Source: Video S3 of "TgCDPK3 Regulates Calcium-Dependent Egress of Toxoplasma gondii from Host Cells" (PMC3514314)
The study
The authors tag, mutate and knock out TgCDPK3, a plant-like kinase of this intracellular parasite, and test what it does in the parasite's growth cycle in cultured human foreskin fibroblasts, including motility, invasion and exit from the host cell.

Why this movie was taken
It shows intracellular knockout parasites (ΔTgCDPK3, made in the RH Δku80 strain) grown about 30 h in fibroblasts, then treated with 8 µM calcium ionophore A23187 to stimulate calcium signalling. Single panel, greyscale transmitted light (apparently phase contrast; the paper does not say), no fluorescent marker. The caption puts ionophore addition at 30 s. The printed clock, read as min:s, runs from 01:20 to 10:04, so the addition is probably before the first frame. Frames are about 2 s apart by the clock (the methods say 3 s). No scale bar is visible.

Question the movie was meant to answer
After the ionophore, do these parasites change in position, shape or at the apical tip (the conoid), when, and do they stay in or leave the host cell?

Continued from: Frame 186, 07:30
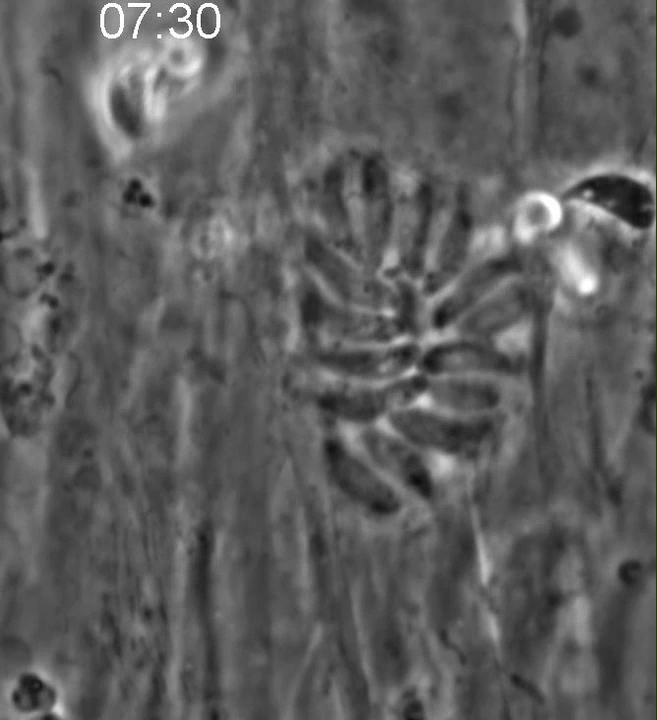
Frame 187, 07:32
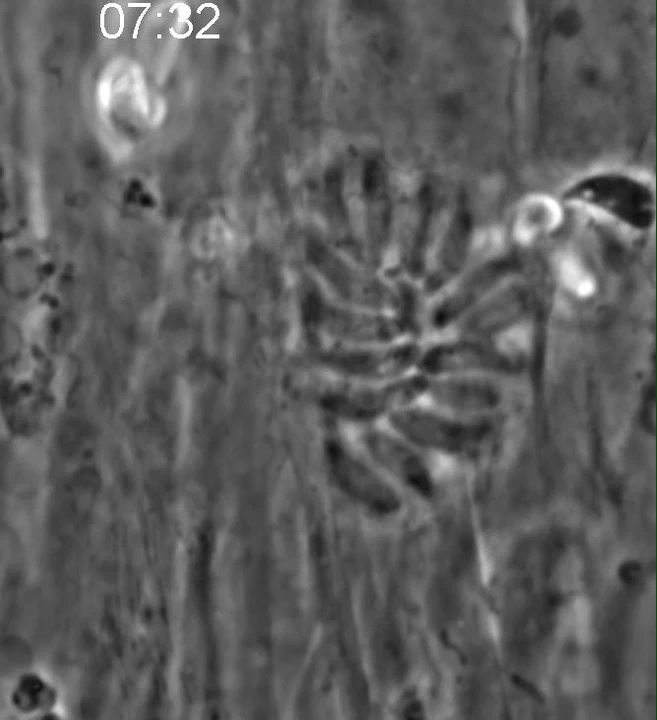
The knockout clone does not move in these two seconds: every parasite, the tilted pair included, keeps its place and outline, as does the neighbouring vacuole. The stress fibres and granules stay equally sharp, so focus does not hide a response, but the interval is too short to add to the case for delayed egress.

The phase-bright structure beyond the rosette does change. Its spread-out loops and the dark pocket between them collapse into one compact ring with a small side lobe, and a streak now trails away from the rosette. Taking a tachyzoite as roughly 6–7 µm long, parts of it shifted by several micrometres in about two seconds. That is faster than actin-driven ruffles usually extend. A loose host membrane fold flapping in the medium, or an extracellular parasite twisting above the cell, would fit better; its origin is unresolved.

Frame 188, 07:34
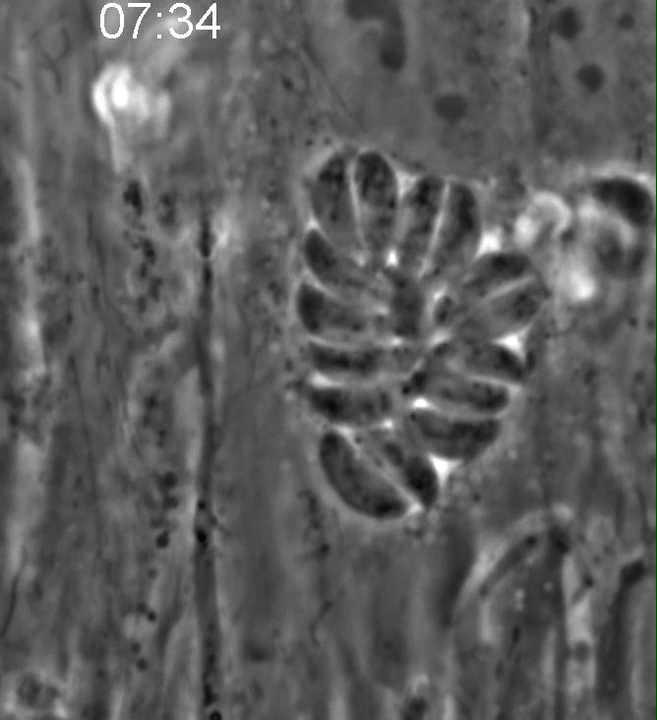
The knockout clone is still sealed in its vacuole about seven minutes after the probable ionophore addition, and nothing in these two seconds looks like motility. Focus jumps back from the stress fibres to the host nucleoli, and the parasites reappear plump and smooth, each in its old place with the same neighbours, the tilted pair included. This confirms that the slim bodies and hazy clefts at 07:30 were due to depth, not shrinkage or vacuole breakdown.

The sharply bounded, phase-bright corners between parasites show that the vacuolar space has not visibly collapsed, though it could still be leaky to small molecules. Most outer ends are rounded, and no conoid can be identified. The small dark oval near the centre lies where a parasite's inner end was already visible, so it is probably that end or residual-body material rather than a new arrival. The neighbouring vacuole merely blurs, with no sign of exit.

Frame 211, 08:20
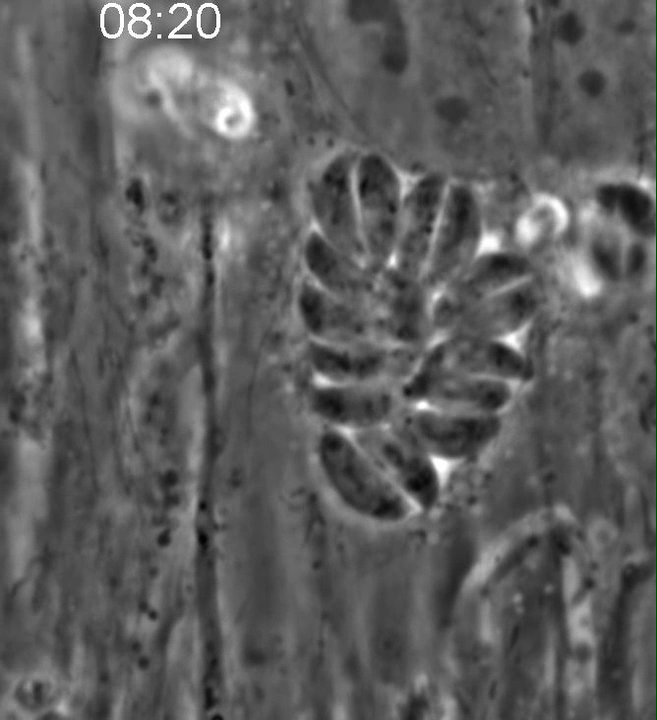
The knockout clone is still held in its vacuole nearly eight minutes after the probable ionophore addition. Every parasite, the tilted pair included, keeps its place and neighbours while the host nucleoli stay visible, so sustained motility has still not begun. With calcium presumably raised, the picture of delayed egress without TgCDPK3 strengthens, though with no control.

By 08:20 one parasite facing the neighbouring vacuole has a slightly narrower outer tip, but a small focus change also sharpens that vacuole, so this is not clear conoid extrusion. The same change shows two bodies side by side beneath a darker, notched one, so the vacuole holds at least two parasites; the dark one may lie above or below them, and none is leaving.

The phase-bright structure beyond the rosette spreads into a broad rim by 07:50, refolds, and forms a compact ring by 08:12 that shifts toward the rosette. It has stayed in one area throughout, which would fit a tethered host membrane or blebs, but its speed keeps an object above the cell, such as an extracellular parasite, possible.

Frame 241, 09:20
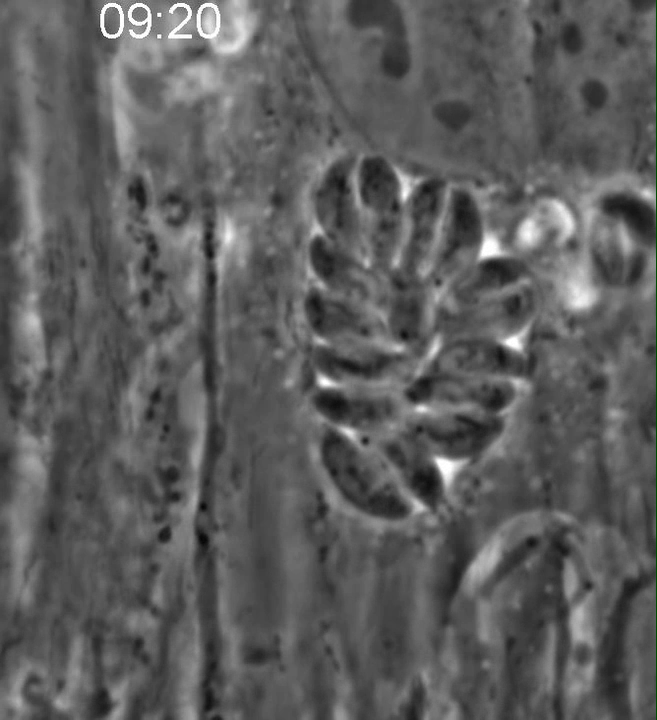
The knockout clone is still held in its vacuole nearly nine minutes after the probable ionophore addition. Through 09:12 the host nucleoli stay visible, and every parasite, the tilted pair included, keeps its place and neighbours, so the signalling-to-motility block (or long delay) persists for almost another minute, again without a control.

By 09:20 the host nuclear edge and cytoplasmic granules sharpen, so the parasites' mottled interiors mainly reflect a new focal depth. One parasite beside the host nucleus now has a rounded outer end above a narrower body. A motile constriction is possible, but the focus change makes this uncertain, and it has not moved out of its slot. No conoid is resolved. The neighbouring vacuole shows a clearer boundary around its bodies, with none leaving.

The phase-bright structure spreads into a broad rim by 08:50 and gathers into loops by 09:10. Its bright loop ends farther from the rosette while a thin edge stays behind, so tethered membrane and a mobile body above the cell both remain possible.

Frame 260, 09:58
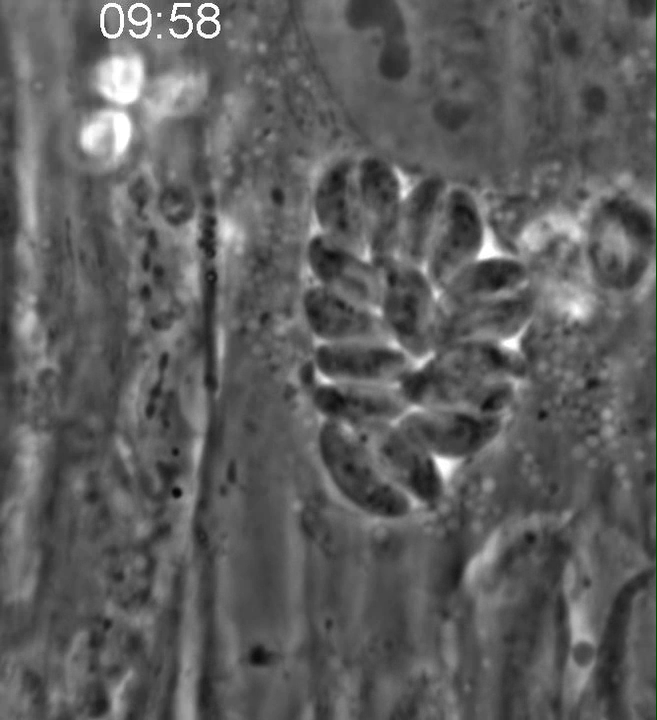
The knockout clone is still held in its vacuole nearly nine and a half minutes after the probable ionophore addition. Through 09:56 the host nucleoli stay sharp and every parasite, the tilted pair included, keeps its place and neighbours. Calcium-triggered motility therefore stays unproductive without TgCDPK3, though with no control.

A focal step by 09:58 brings back the central parasite, blurs two neighbours into one broad body and reveals host granules, so none of this is movement. The parasite beside the host nucleus that looked constricted at 09:20 now has a smooth outline in the same slot, so that constriction was probably focal. A dark knob reappears on the side away from the neighbouring vacuole, but it sits between two outer ends rather than capping a tip, which favours a host organelle over a conoid.

The phase-bright structure spreads by 09:32, then gathers into rounded bodies that shift several micrometres and brighten by 09:58. They could be blebs, curled membrane or extracellular parasites seen out of focus above the cell.

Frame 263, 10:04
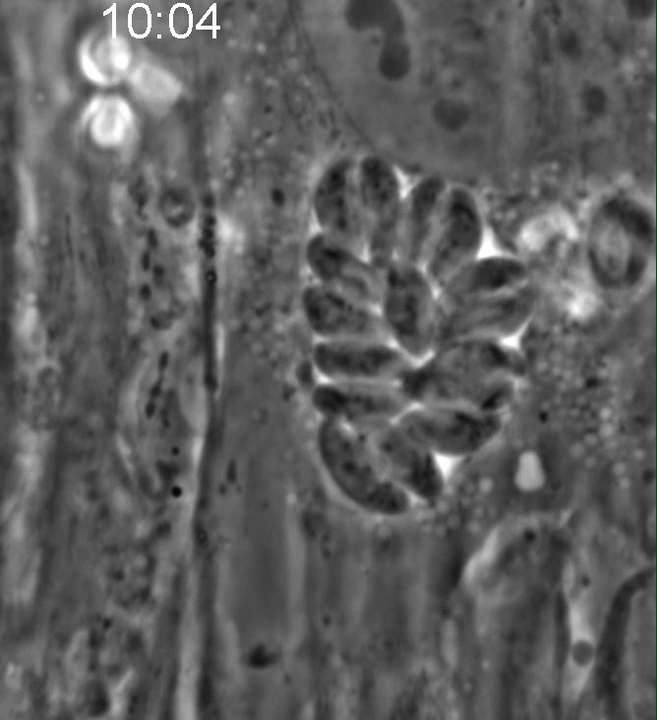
The knockout clone is still inside its vacuole as the movie ends, about nine and a half minutes after the probable ionophore addition. Over these six seconds, at steady focus, every parasite keeps its place and neighbours, the tilted pair included. The one clear reorientation, near 02:12, and the later drawn-out finger on a flank parasite never grew into gliding. Without TgCDPK3, an imposed calcium rise therefore probably fails to start productive egress on this timescale. Other work puts the mutant delay at about ten minutes (PMC3510250), so this clone could still be merely late. The movie cannot separate a long delay from a block, lacks a control, and never resolves an extruded conoid.

A small phase-bright body appears at 10:02 in the host area beside the tilted pair and lengthens by 10:04. It is less than half a tachyzoite long and no parasite is missing, so it is not an escapee; a host bleb or drifting membrane fragment is more likely.

The bright bodies beyond the rosette stay rounded while shifting and drawing closer together, which fits blebs, curled host membrane or bodies above the cell better than spreading ruffles.

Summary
A *Toxoplasma* clone of about 16 tachyzoites, consistent with four synchronous divisions, occupies a parasitophorous vacuole beside the host nucleus. In wild-type parasites, raised calcium triggers microneme secretion, conoid extrusion and actin-myosin gliding, and PLP1 helps breach the vacuole. Ionophore imposes the calcium rise, so this movie tests what follows it without TgCDPK3.

The rosette stayed ordered until about 02:02. Two neighbouring parasites farthest from the host nucleus then turned together by about 30–35° until 02:12, as their flank neighbours levelled out, and stopped. From about 03:56 to 04:22 one flank parasite drew its outer end into a finger roughly 1 µm wide, still present at 05:52. Neither movement became gliding, and the clone kept its neighbours until 10:04, about nine and a half minutes after the probable ionophore addition. Most other apparent shape changes followed focus and reversed, including the slim bodies at 07:30–07:32. The vacuole did not visibly collapse. The calcium signal therefore probably did not couple to sustained motility or vacuole breach, although secretion and parasite calcium were not measured.

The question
The movie answers partly. It is clear on exit: no parasite leaves the rosette's vacuole, as 01:20, 03:32, 05:08 and 10:04 show, and the steady-focus stretches at 05:08–05:52 and 05:56–07:28 show no gliding within it. On position, the clear change is the paired turn at 02:02–02:12, still present at 03:32. On shape, the finger at 03:56–05:52 is probably real; its later loss coincides with a focus step. The conoid is unresolved. Dark knobs at outer ends (01:50–02:08, 03:38) and the finger are over 1 µm wide, whereas a conoid is about 0.25 µm high and under 0.4 µm wide (PMC10190553), so they would be whole apical ends or host organelles. The pointed tips at 02:46 and 03:40 could be natural taper. In other work 98% of parental but under 2% of knockout vacuoles lysed in two minutes at 1 µM ionophore, and the mutant delay was about ten minutes (PMC3510250). The stillness fits that delay, but with no control or later frames in this movie, it cannot separate delay from block or assign the cause to TgCDPK3 loss.

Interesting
1. Two neighbouring parasites turn together, then stop, and another stretches its outer end. This could be brief, weak motor activity without TgCDPK3, or passive settling and squeezing. The turn is fairly certain and the finger probable; their cause is not. Test: a calcium reporter and an apical marker at fixed focus, with cytochalasin D or MyoA loss, alongside wild-type and complemented parasites.

2. A phase-bright structure beyond the rosette reshapes by micrometres within seconds and ends as rounded bright bodies, and small vesicles look more numerous beside the rosette at 10:04 than at 01:20. Host blebs, a loose membrane fold or extracellular parasites above the cell are all possible. The movement is certain, its nature and cause are not, and the vesicle increase may be focal. Test: z-stacks and a membrane dye, with and without ionophore, in infected and uninfected cells.

3. A dark crescent with a bright halo lies at the neighbouring vacuole at 07:32, in a different focal plane from the rosette. It may be a parasite in that vacuole or an extracellular one above or below it. Confidence is low. Test: z-stacks, with SAG1 staining before permeabilisation.

